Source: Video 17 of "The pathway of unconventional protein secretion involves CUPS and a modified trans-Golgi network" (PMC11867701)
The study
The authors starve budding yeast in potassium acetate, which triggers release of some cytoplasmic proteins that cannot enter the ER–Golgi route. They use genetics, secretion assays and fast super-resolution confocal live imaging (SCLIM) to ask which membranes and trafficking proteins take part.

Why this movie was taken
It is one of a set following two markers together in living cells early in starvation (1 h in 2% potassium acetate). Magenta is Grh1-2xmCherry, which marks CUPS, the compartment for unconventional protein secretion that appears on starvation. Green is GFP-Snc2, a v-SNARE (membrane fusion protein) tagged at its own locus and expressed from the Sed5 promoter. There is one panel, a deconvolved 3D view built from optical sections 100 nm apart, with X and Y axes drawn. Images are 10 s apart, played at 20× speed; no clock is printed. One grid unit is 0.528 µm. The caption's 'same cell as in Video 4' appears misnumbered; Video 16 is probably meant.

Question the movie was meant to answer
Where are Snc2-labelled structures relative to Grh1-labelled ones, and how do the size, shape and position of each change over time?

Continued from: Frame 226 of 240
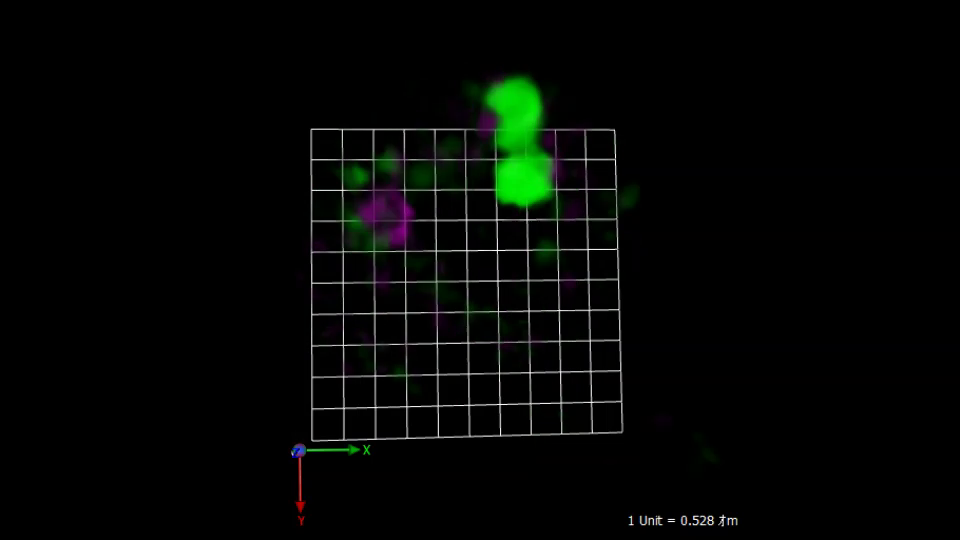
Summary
In starvation, Grh1 leaves its early Golgi and ER-exit-site distribution and gathers into CUPS, clustered vesicles and tubules averaging about 200 nm by electron tomography (PMC4868542). The body here is about 1 µm across, so it probably holds several. Snc2 is a v-SNARE that cycles between secretory vesicles, the plasma membrane and endosomal or late-Golgi membranes; no surface rim of it is seen here. The two kept separate main compartments throughout. The movie shows 16 images, 10 s apart, spanning 150 s.

The probable CUPS persisted but alternated between compact (about 30–50, 90, 110 s) and loose (70, 100, 120, 140 s) states, with a brief recovery at 130 s. It moved about 0.4 µm per image (up to 0.8 µm) without net travel. Grh1 across the cell faded to about 27%. Another Snc2 movie from the same experiment (Video 16) faded to 47%, so bleaching probably contributes, but the CUPS dip at 120 s reversed and is not bleaching. Smaller Grh1 clusters came and went. The Snc2 compartment lost about a third of its area by 30 s. It went from a lobed mass to a ring (10 s), a cup (70 s), a compact body (90 s), two bodies (140 s) and linked bodies (150 s). Small Snc2 elements beside the CUPS turned over within about 10–20 s.

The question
The movie answers this partly. The main Snc2 compartment stays more than 1 µm from the main Grh1 body in every image. Small Snc2 structures instead lie beside the CUPS: on its shoulder (frames 31–46), below it (106), on its flanks (151), and along it as arches (181). None forms a visible coat. The CUPS changes shape and wanders, while the Snc2 compartment remodels more extensively near one site. Weaker Grh1 repeatedly adjoins or overlaps that compartment (16, 46, 91–121 and 151). Bright bodies hide what lies behind them; with depth overlap, 10-s sampling and one cell, contact, fusion, transfer and secretion remain unresolved.

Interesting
1. Grh1 recurs in pockets and clefts of the large Snc2 compartment, most strongly at 60 s (frame 91). It then fell about fourfold between 70 and 90 s as the CUPS gained a third, with the cell total level. Grh1 membrane may pass between them, or be hidden behind Snc2. In Video 16 a second Grh1 body also stays beside or among Snc2 membranes, so a distinct pool is plausible. I am fairly sure of the recurrence, not of enclosure or transfer. Orthogonal sections, correlative electron tomography and photoconversion of Grh1 at either site could test this.

2. The CUPS loosens and recompacts within tens of seconds. From 90 to 100 s it spreads with no loss of Grh1 signal, as reversible tethering of its vesicles and tubules would allow. In Video 16 the main Grh1 body stays compact for 150 s, so this is not seen in every CUPS. I am moderately confident in the shape change, though rotation could contribute. Faster volumetric imaging, with acute depletion of Grh1 or candidate tethers, would test it.

3. The large Snc2 compartment appears to divide and rejoin (frames 211–226) with its signal unchanged, so it may comprise separable endosomal or late-Golgi bodies, or vesicle clusters. Confidence in membrane fission or fusion is low. Photobleaching one body would test continuity; Sec7, Tlg2 and Sec4 markers, plus GFP-Snc2 driven by its own promoter, would test identity and expression artefacts.

